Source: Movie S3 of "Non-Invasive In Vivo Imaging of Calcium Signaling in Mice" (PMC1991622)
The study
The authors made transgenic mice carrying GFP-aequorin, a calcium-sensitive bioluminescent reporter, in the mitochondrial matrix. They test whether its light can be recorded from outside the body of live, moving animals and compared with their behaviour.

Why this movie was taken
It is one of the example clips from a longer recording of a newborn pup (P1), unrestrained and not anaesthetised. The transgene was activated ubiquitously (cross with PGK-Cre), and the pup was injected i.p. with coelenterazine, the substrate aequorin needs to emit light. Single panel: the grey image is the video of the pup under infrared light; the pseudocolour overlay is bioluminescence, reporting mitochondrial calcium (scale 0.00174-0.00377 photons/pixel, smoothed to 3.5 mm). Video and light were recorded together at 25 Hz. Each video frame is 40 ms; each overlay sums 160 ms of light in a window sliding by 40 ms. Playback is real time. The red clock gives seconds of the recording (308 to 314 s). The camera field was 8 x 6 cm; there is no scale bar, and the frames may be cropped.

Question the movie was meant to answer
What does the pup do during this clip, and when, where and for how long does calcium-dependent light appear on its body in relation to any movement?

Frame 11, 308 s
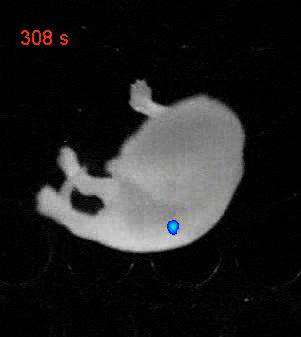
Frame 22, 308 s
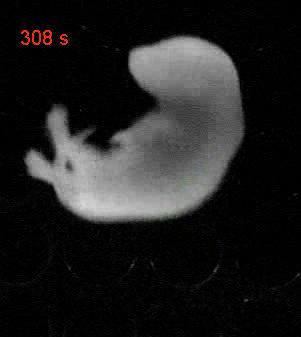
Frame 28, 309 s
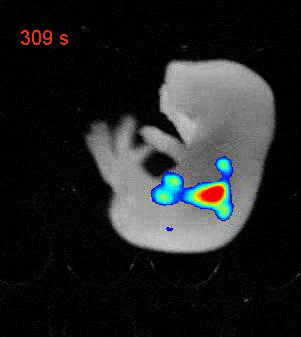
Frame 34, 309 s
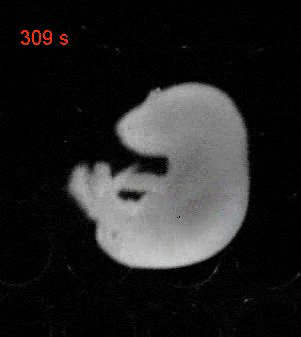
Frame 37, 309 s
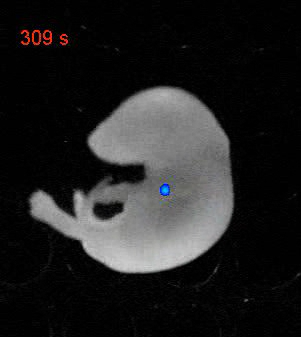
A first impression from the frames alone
Mitochondrial calcium light returns about twice a second whatever the pup is doing. Seen: about fourteen trunk pulses, with peaks mostly 0.40-0.56 s apart, occur while the pup curls (frames 28, 67), holds (82) or extends (15, 141). Known: newborn motor networks produce spontaneous bursts, and breathing in newborn rats is close to this rate. Inference: the pulses may follow a recurring drive rather than movement direction. A spinal or brainstem burst generator, breathing-related effort, or a hiccup-like diaphragm and body-wall burst could each supply it. Six seconds is too short to prove a true rhythm.

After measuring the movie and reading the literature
Newborn's trunk calcium light pulses twice a second
In a six-second clip of one wriggling newborn mouse, calcium-dependent light from the trunk comes as 14 brief flashes about half a second apart, near a newborn's breathing rate, whereas the source paper describes this activity as a sustained rise; what drives the flashes is untested.

The test that would name the cause, respiration and EMG beside raw photon times, cannot be run from this movie, and the contour tests available did not reveal breathing locked to the light. What follows about cause is inference.

The observation itself holds. In one pup, over six seconds, trunk light comes as 14 separate flashes; 12 of 13 intervals lie between 0.40 and 0.56 s and one is 0.70 s. The train correlates with itself at one cycle (0.61) and two (about 0.45), which none of 480 simulated steady noise sources approached (largest 0.29). Each flash probably lasts only 40-80 ms beneath the 160 ms display window. Fourteen events cannot separate an oscillator from bursts with a refractory period near 0.4 s.

'Whatever the pup is doing' needs narrowing. Motion, posture and the back edge show no significant lock to the light. But the silhouette shortens in 7 of 14 flashes, lengthens in 3 and barely changes in 4, a lean towards curling that falls short of significance (p=0.07). The quietest flash is followed at once by a small shift of the back. So no detectable coupling was found; independence was not shown.

A breathing-rate drive to trunk muscle is my leading explanation at about 40%. The rate, 125-131/min, fits awake P0/1 mice at 140+/-38/min, and single twitches in this mouse line give brief mitochondrial light. Movie S2 speaks against the simple version: the one breath-like belly and back excursion at rest gave no light, at a sensitivity that should have shown six to eight photons. Breaths would have to be effortful or recruit more muscle during activity. A burst generator for wriggling, separate from breathing, is almost as likely (about 37%). Hiccups, cries, heartbeat and artefact are less likely. Trunk location does not decide, since the substrate was injected into the abdomen and the S2 startle lights the trunk too.

The paper calls the state sustained, draws it on a >700 s axis and scored movement once a second. Figures 4, 5, 6 and 7 were viewed and none resolves the train. The nearest opened work is the source paper itself, with evoked twitch-by-twitch light in adult hindlimb. What remains new is small but concrete: in this one clip, 'sustained' calcium is a train of discrete half-second events. Whether that holds in other pups or bouts is unknown; 0 of 4 other movies can test it.

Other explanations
1. Spinal or brainstem burst generator driving axial or abdominal muscle during wriggling, independent of breathing (about 37%). For: the clip lies within the movement bout; twitch-like brevity; 7 of 14 pulses with shortening (p=0.07) and a body shift just after the quietest pulse. Against: no 2 Hz peak or significant lock in motion, posture or back edge, though silhouettes can miss co-contraction.
2. Irregular bursts with a strong refractory period (about 10%). For: a 10-frame dead time reproduces the CV. Against: the dead time must nearly equal the mean interval.
3. Hiccup-like or cry-related expiratory bursts (about 8%). For: brief; expiratory muscles drive phonation, and neonatal isolation cries activate the same premotor neurons. Against: no sound or EMG recorded.
4. Heartbeat (about 2%). P0/1 rodent hearts are faster (rats 276/min, mice faster), one interval is 1.5 times the mean, and no pulse is seen at rest in S2.
5. Counting noise, display or camera artefact (about 3%). Steady noise never reproduced the autocorrelation. In the frames tested, 96% of the light is on the body at the matching frame and 80% five frames later, although earlier frames fit equally well (95-97%), as expected from a trailing window. No fixed-field pulsing in S2.

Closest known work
Nearest opened: PMC1991622 (source): same movie; twitch-by-twitch mitochondrial light in adult hindlimb, 'sustained' light in moving pups. Left as new: in this clip the sustained rise resolves into 14 flashes at about 2 Hz.
PMC3643944 (opened): awake P0/1 mice breathe 140+/-38/min; same rate, piezo sensor, no calcium.
PMC7946987 (opened): neonatal rats at P1 about 138-142 breaths/min; plethysmography, no calcium.
PMC10689238 (opened): expiratory muscle and cry circuit; no calcium light from muscle.
PMC3092744 (opened): red aequorins in mice; no newborn rhythm in passages found.
PMC6862566 (not opened, abstract opening only): mitochondrial GFP-aequorin light reflects spontaneous trunk contractions in zebrafish embryos; nearest in kind, different animal.
PMC5811543, PMC4133733 (not opened): axial rhythm circuits in isolated neonatal cord.

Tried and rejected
Lock of light to motion, speed, length or solidity: within chance. Lock to the back edge at 8 heights: within chance, p=0.45-0.68. Excess of shortening pulses: 7 of 14, p=0.07, not established. Breath-like trunk excursion in the quiet stretch (frames 69-92): none separable; the back instead shifts with the body just after the flash. Flank-shading change at pulses: p=0.03, rejected because the overlay hides the dark flank. Steady photon noise: rejected. A lost pulse in the long gap: only traces of light; gap is 1.5, not 2, cycles. The first on-body script failed and was rerun. Photon calibration assumes about 0.1 mm per movie pixel (inferred). Respiration, EMG, raw counts and the full recording: not available.

